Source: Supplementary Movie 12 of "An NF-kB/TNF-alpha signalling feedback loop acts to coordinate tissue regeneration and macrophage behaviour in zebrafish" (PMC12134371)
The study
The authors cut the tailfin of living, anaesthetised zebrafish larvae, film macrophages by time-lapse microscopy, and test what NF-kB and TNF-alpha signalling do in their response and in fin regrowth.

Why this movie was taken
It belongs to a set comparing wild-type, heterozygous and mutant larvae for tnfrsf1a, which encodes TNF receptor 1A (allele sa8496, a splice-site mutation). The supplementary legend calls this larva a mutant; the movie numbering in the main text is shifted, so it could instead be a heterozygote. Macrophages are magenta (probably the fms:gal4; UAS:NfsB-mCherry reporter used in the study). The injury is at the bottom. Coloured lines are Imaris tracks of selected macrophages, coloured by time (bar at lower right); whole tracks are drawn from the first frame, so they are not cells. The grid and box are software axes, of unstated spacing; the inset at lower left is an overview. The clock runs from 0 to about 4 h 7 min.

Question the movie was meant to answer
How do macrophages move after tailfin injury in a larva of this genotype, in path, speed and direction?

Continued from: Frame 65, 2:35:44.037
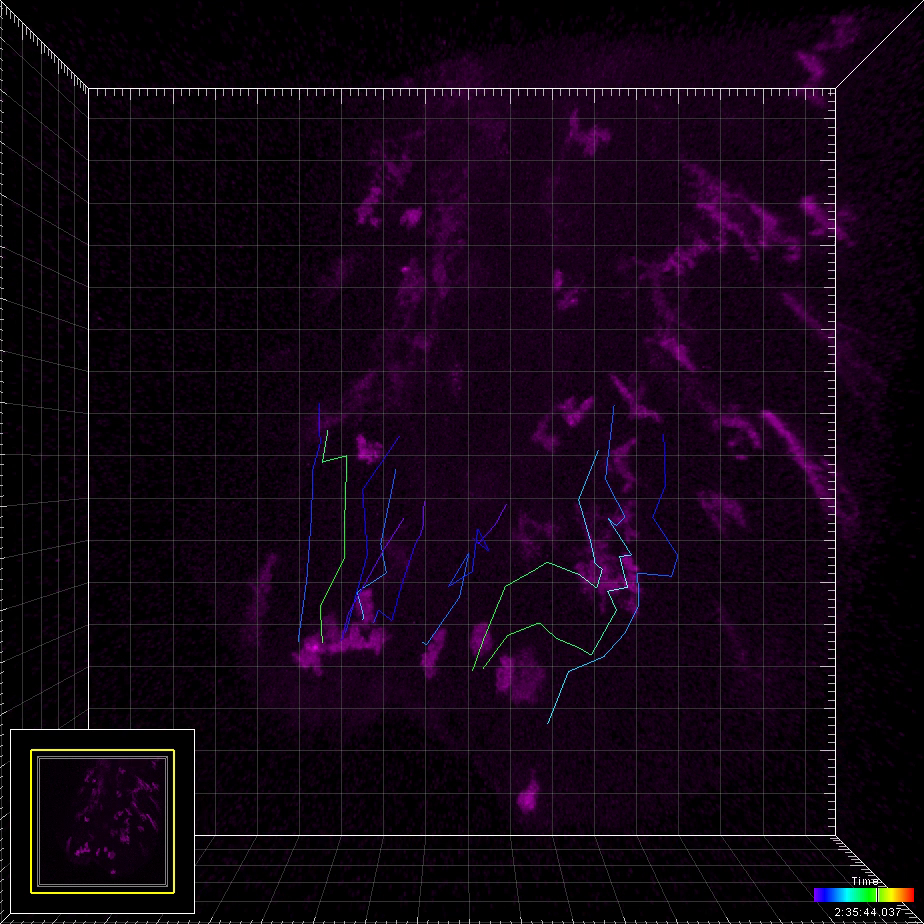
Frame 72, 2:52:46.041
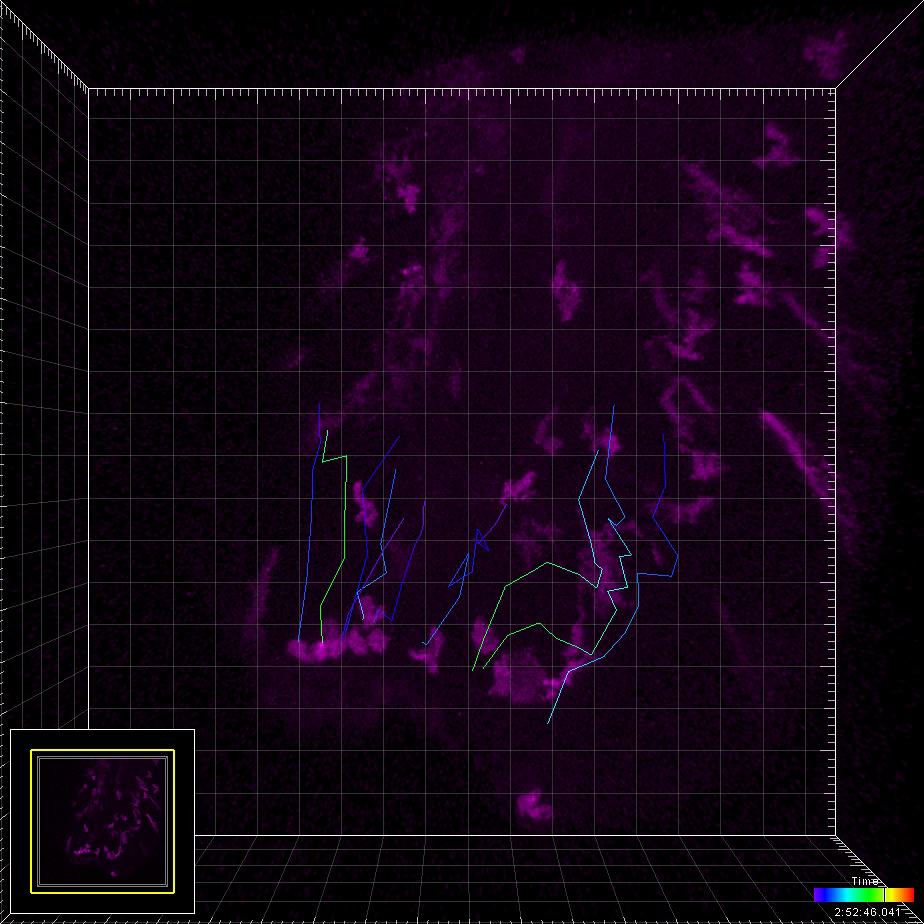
Recruitment resumes as the overlapping group on the leader's flank breaks up. Two macrophages soon separate from its wound-facing side; they then move down to the outer side of the rounded mass, so the crowding was a pause, not a lasting barrier. Weaker signal stays behind at the old site, probably less motile or deeper cells.

Farther back, one macrophage passes over a stationary neighbour, separates from it and travels toward the midline and wound. Another bends into a hook, stretches along its path, then compacts and branches. Along the midline near the trunk, a macrophage covers about three body lengths in roughly 15 minutes and comes to lie over the V-shaped cell that has been fixed there from the start. It may be stopping to sample that cell or simply passing along a tissue route; the frames cannot tell which.

On the opposite flank, a new arrival advances early, then slows behind the wound cluster, which stays put but rearranges into a flatter row. The leader only reshapes. If this is a mutant, late macrophages can still restart and home with impaired TNF receptor 1.

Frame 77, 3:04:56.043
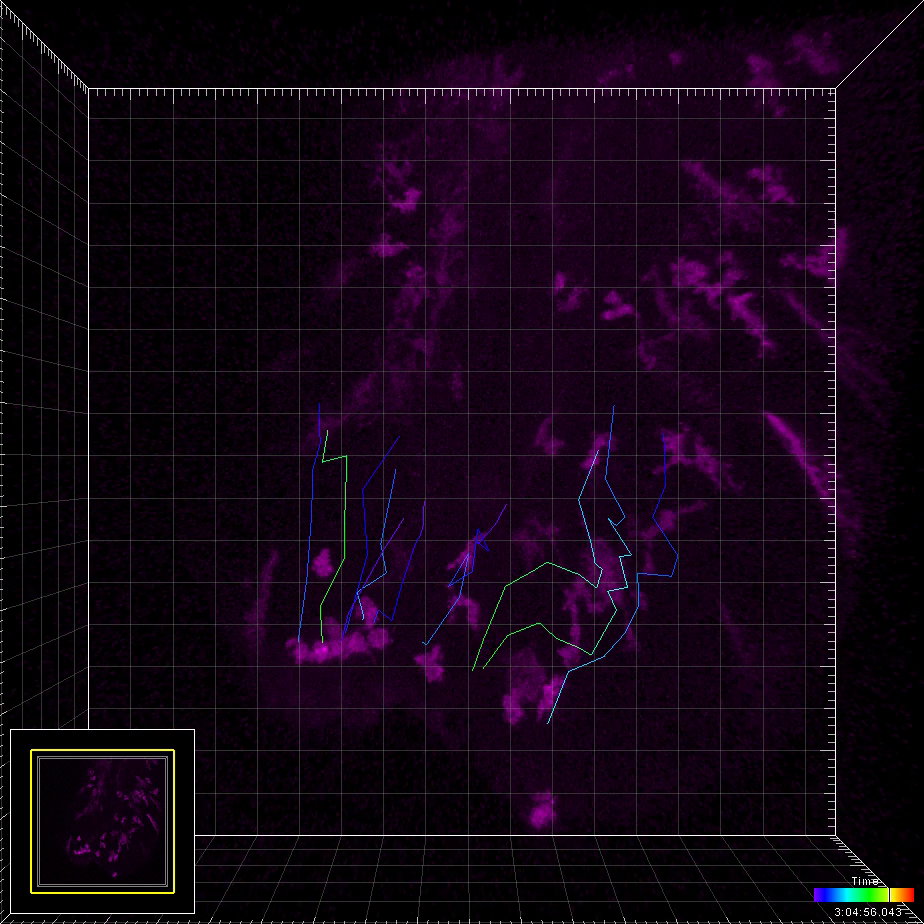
Recruitment keeps advancing along the midline and both flanks, with macrophages moving in bursts. The branched midline cell stretches toward the wound within five minutes and then descends along the central macrophage's earlier route. Ahead of it now lies a bent, branched cell, probably the follower that had rested just behind the rounded mass, because its place there is empty. If so, it has moved sideways toward the wound cluster instead of on toward the cut. On the wound cluster's flank, the newest arrival takes an early step outward and toward the injury, then compacts just short of the cluster, which holds.

Beside the rounded mass, one macrophage extends along the leader's former path and then partly draws back, while the follower on the mass's midline edge slides down to its wound-facing side. This probably reflects local probing, not a sustained run; the leader itself only reshapes.

Near the trunk, the mobile macrophage leaves the fixed V-shaped cell behind, moves sideways and compacts, so that overlap was a passing contact. The hook-shaped cell has left its site, probably joining the branched group nearer the wound, and fresh cells at the trunk end sustain supply.

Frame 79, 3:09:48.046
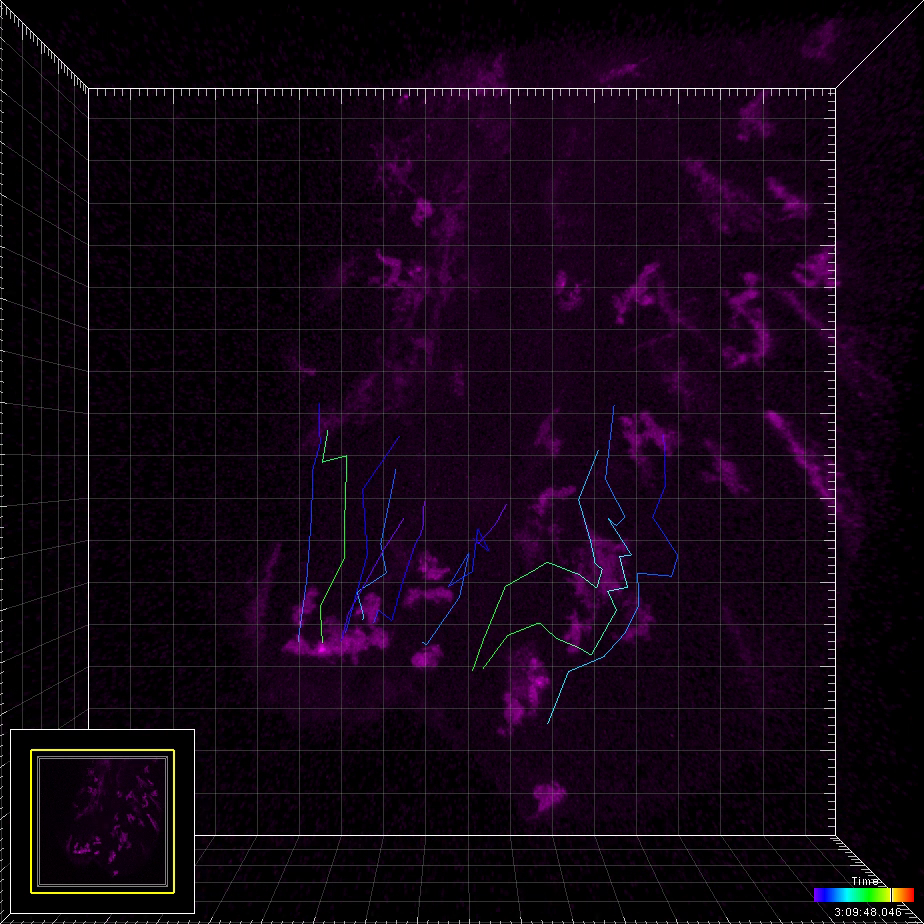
Recruitment turns partly sideways as macrophages near the midline shift toward the wound cluster. The midline cell that had been following the central macrophage's old route and the bent cell ahead are gone from their places, and two compact cells lie beside each other on the cluster's side. If the bent cell was the follower from the rounded mass, it has also slipped slightly back from the cut. Signals from gathered macrophages could be pulling them, but so could a sideways wound gradient. This is effectively one imaging step, so the identities and paths are inferred.

On that flank, the newest arrival apparently closes the last gap, as its former spot is empty and new signal sits on the cluster's outer edge. Its compaction was therefore probably a brief pause. At the rounded mass, the two bright macrophages on its wound-facing side now lie over its paler body.

Across the fin, one macrophage seems to bend inward toward the stationary paler cell, while a branched group splits. Another cell has probably moved from its site to the outer side of the group above the rounded mass. The crowd near the trunk also loosens into hooked and stretched cells. The leader only reshapes, and the fixed spindle stays put.

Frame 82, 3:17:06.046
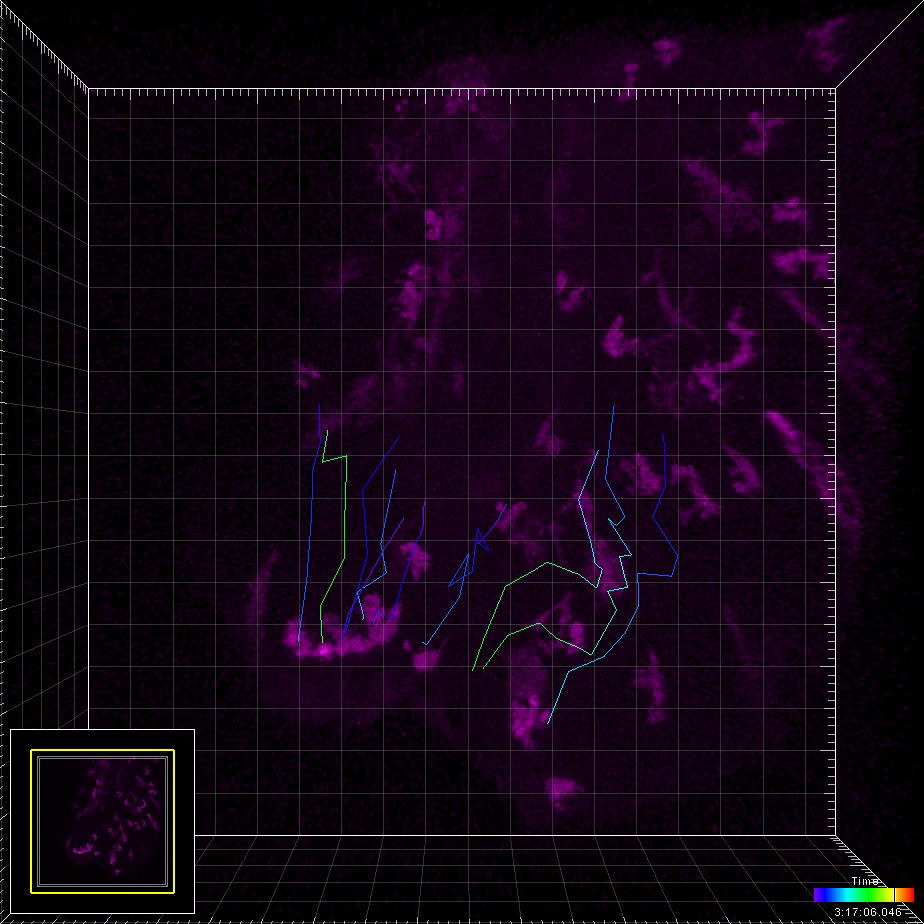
Recruitment turns back toward the injury on both flanks, while the wound cluster gains material and tightens into an almost continuous arc. Of the two compact cells beside it, only one stays distinct; the other has probably merged into the cluster's inner edge, which is now fuller. That supports attraction toward the wound or its gathered macrophages, though their signals cannot be separated here.

On the other flank, the two bright macrophages that lay over the rounded mass close up at its wound-facing edge and move partly beyond it, while the paler body underneath stays put. Outside the mass, another macrophage appears more than a body length closer to the cut and stretched along its route, probably the cell that had just moved there. The inward-bending cell instead continues toward the midline, so neighbours still follow different headings.

Farther back, the branched group resolves into separate cells nearer the wound. Another macrophage compacts after leaving the thin, fixed curved cell behind, and the hooked one extends a broad arm inward and woundward. The leader and fixed spindle hold. If this is a mutant, late homing persists despite impaired TNF receptor 1.

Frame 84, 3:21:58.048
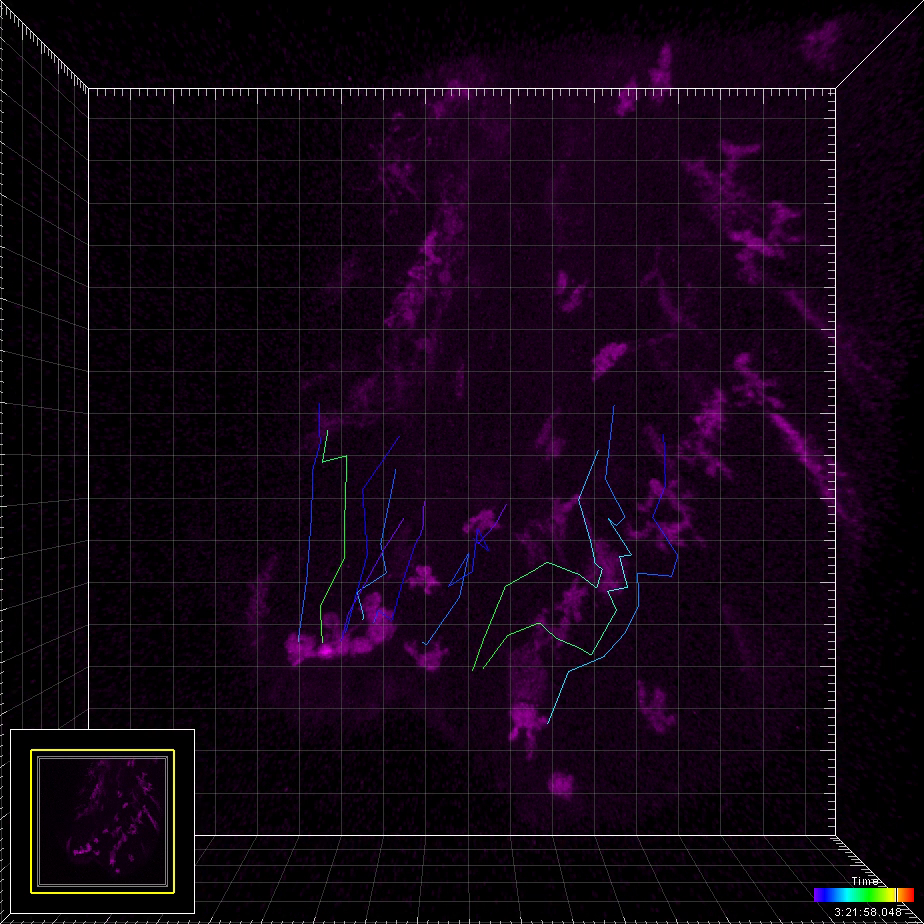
Recruitment keeps moving in from the rear while macrophages at the wound round up. On the leader's flank, the hooked macrophage has left its site. Branched signal now lies closer to the wound and beside the upper end of the fixed spindle, so one or two cells probably descended about a body length. Ahead of them, two neighbouring macrophages converge into one overlapping mesh of arms. These links are inferred, because effectively one imaging step separates the positions. Nearer the trunk, cells shift inward from the fin margin.

The inward-bending macrophage now stands clear of the paler stationary cell, compact near the midline. It therefore passed that cell rather than joining it, and it may be following the sideways route toward the wound cluster.

The cluster holds but resolves into rounded lobes, consistent with retained macrophages reducing protrusion, though phagocytosis is not shown. The leader also compacts. At the wound-facing edge of the rounded mass, the macrophages that had moved over it form one bright body with short fingers toward the cut, probably probing; the paler mass behind them does not move. The cell outside it creeps onward.

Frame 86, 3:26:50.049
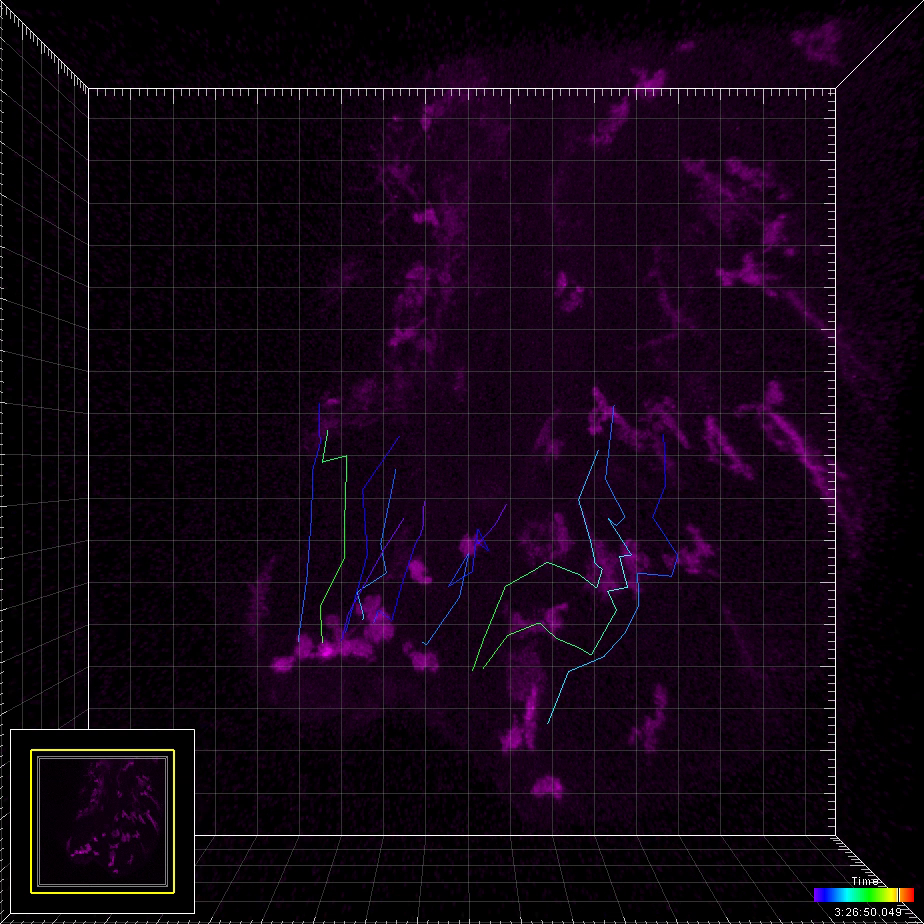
Recruitment advances in step from the trunk toward the wound, while macrophages at the injury rearrange. On the leader's flank, the overlapping mesh is gone: one branched cell now stands alone nearer the wound and toward the fin margin, so that crowding was temporary; its partner can't be followed. Behind it, a macrophage beside the fixed spindle draws out into a slim, wound-pointing form. The compact midway cell has probably descended about a body length and branched, joining other cells there. These links are inferred across one imaging step. Stretched cells near the trunk also descend, so supply continues.

Above the rounded mass, one macrophage shifts toward the midline and wound. At the mass's wound-facing edge, the single fingered body resolves again into a long streak, partly over the mass, and a compact lobe beside it, as expected if two macrophages had been overlapping there.

At the cluster's outer end, a lobe separates slightly outward and woundward, so gathered macrophages are not fixed in place. The inward-bending cell rounds up and edges toward the cluster; the leader barely shifts.

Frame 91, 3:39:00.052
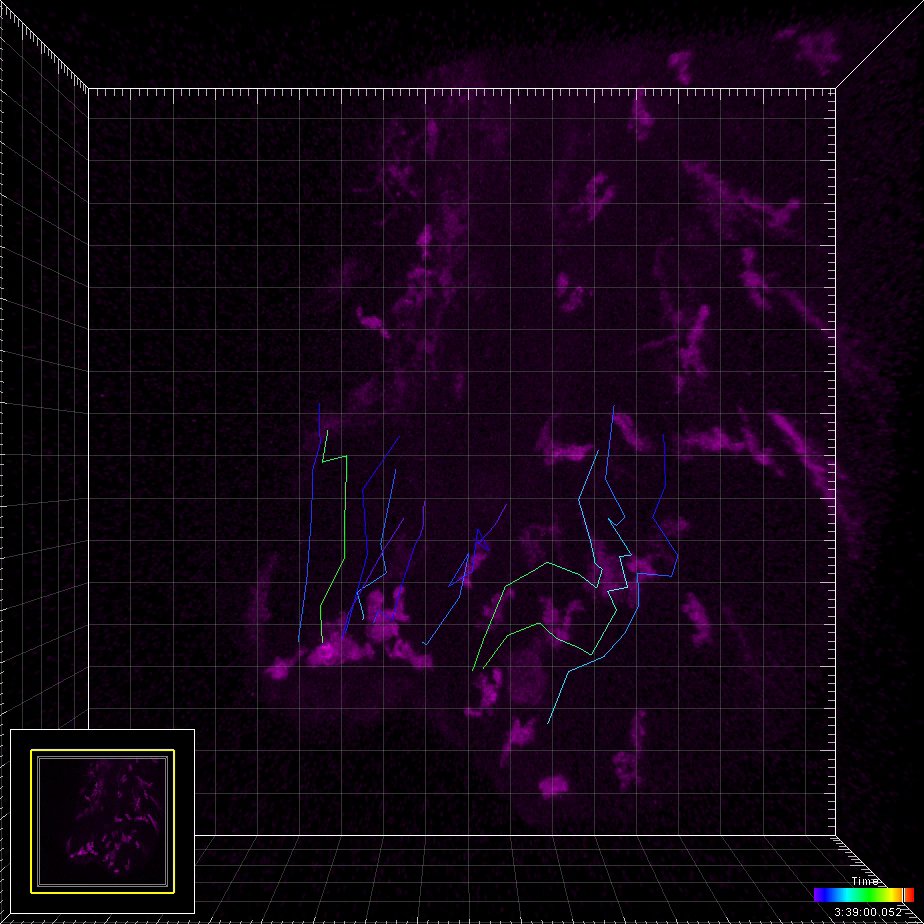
Recruitment at the wound continues on both sides as macrophages join or leave local clusters. One compact macrophage near the midline branches and then apparently reaches the wound cluster's inner edge, which gains fresh lobes, while the one behind it stretches toward the injury. At the rounded mass, the two overlapping macrophages part in opposite directions. One passes back over the mass, away from the cut, and pulls free on its midline side, leaving a paler body in place; the other pulls free toward the wound and stops between the mass and the leader. The mass itself is therefore a separate, less motile or deeper body. The leader barely shifts, while the macrophage outside the mass creeps woundward.

Farther back, a branched macrophage stretches, and a compact cell then lies about a body length nearer the wound. Others turn inward, one overlapping the stationary V-shaped cell.

Near the trunk, a midline macrophage descends early, then slows. Another probably drops late onto the fixed curved cell, and one on the opposite flank leaves the caudal tissue sideways. If this is a mutant, impaired TNF receptor 1 still permits late supply.

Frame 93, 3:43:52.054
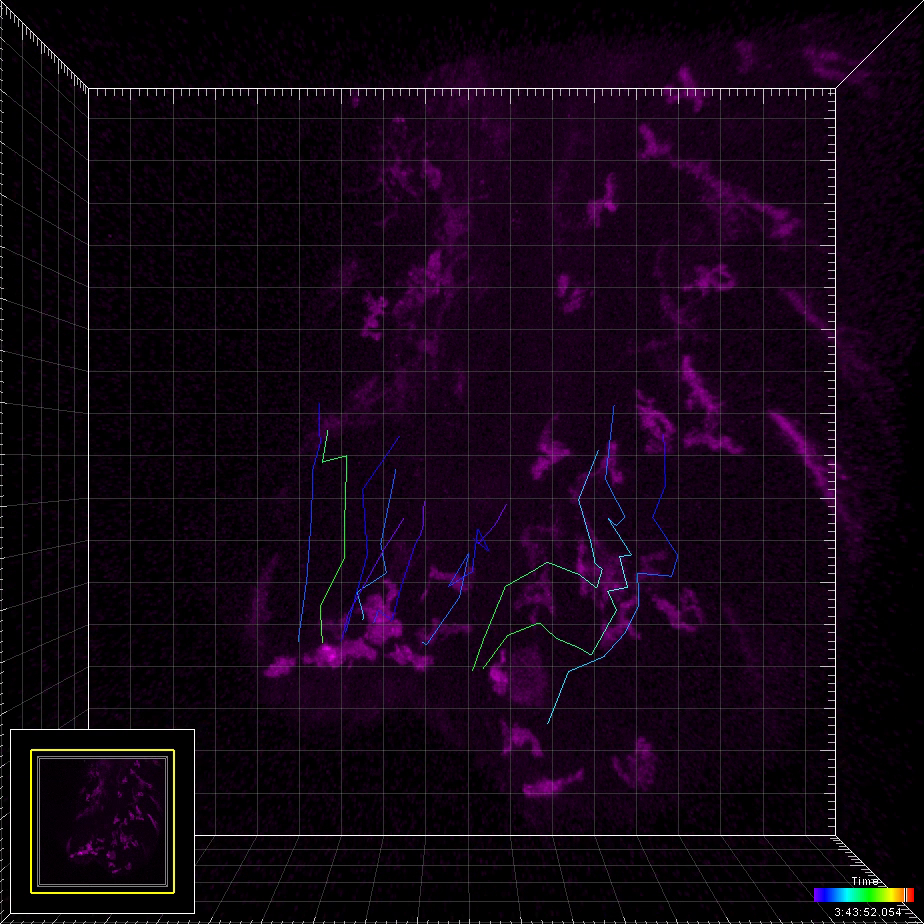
Recruitment keeps its sideways branch toward the wound cluster, while macrophages farther back resume their descent. Near the midline, two cells have turned crosswise: the upper stretches toward the cluster, and another now lies against its inner side, probably the lower cell after moving about a body length. This strengthens the case for a sideways cue, whether from the wound edge or the gathered macrophages.

On the leader's flank, the macrophage on the fixed curved cell has apparently moved off woundward, leaving that thin cell behind, so this was another passing contact. Its neighbour nearer the margin probably shifted inward to replace it. The fixed spindle again stands alone. These links span one imaging step and are inferred.

Near the injury, cells mostly reshape. The leader extends a sideways arm, probably probing along the cut, and the macrophage outside the rounded mass shortens and broadens. The cell that had pulled free now rounds up against the mass, so its separation was brief.

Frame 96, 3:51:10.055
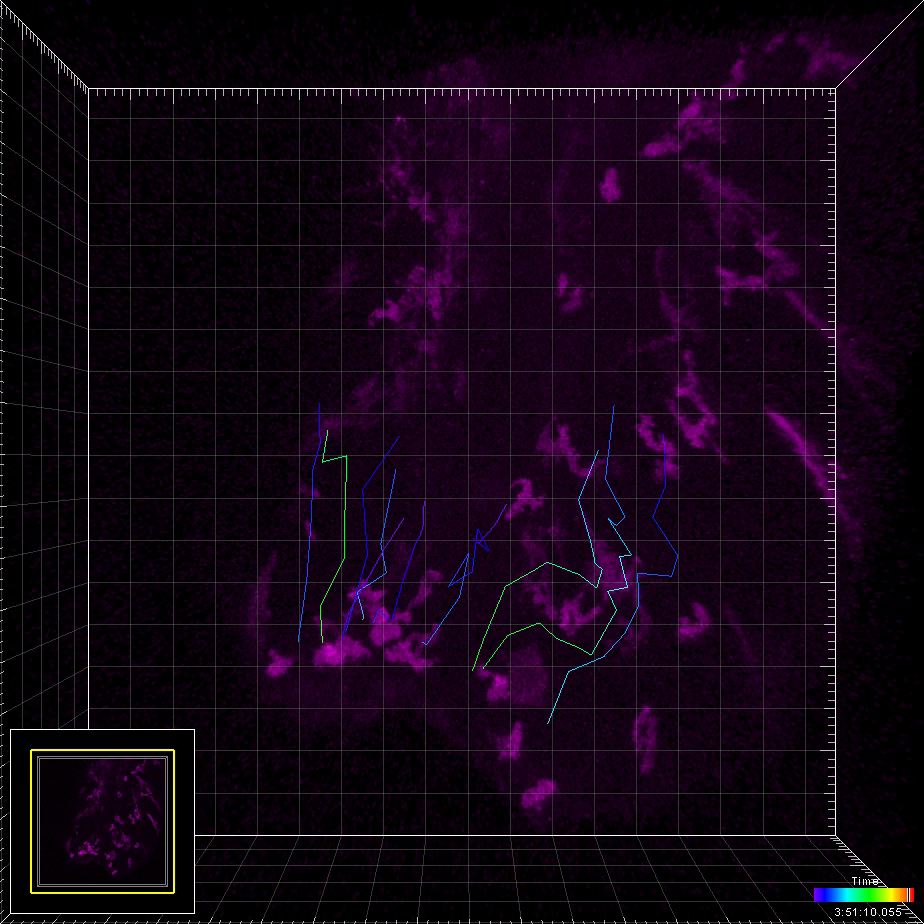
Recruitment advances again along the midline, while macrophages nearest the cut retract their arms and round up. The bright macrophage over the stationary V-shaped cell has apparently pulled free about a body length toward the wound, exposing the paler body beneath. Behind it, a cell from the leader's flank probably stretched inward to take its place. Such repeated passing favours a shared sideways route, though contact sampling remains possible. Ahead, the upper crosswise macrophage reaches the wound cluster's inner edge and the lower one is no longer distinct, so both have probably joined it.

On the leader's flank, a macrophage above the rounded mass shifts toward the midline and branches. Farther back, two neighbours link into an open ring of arms, touching or overlapping in projection.

The leader withdraws its sideways arm, supporting brief probing, and the cell outside the mass lengthens again without advancing. Near the trunk, overlapping macrophages obscure individual paths. These links span about one or two imaging steps and are inferred.

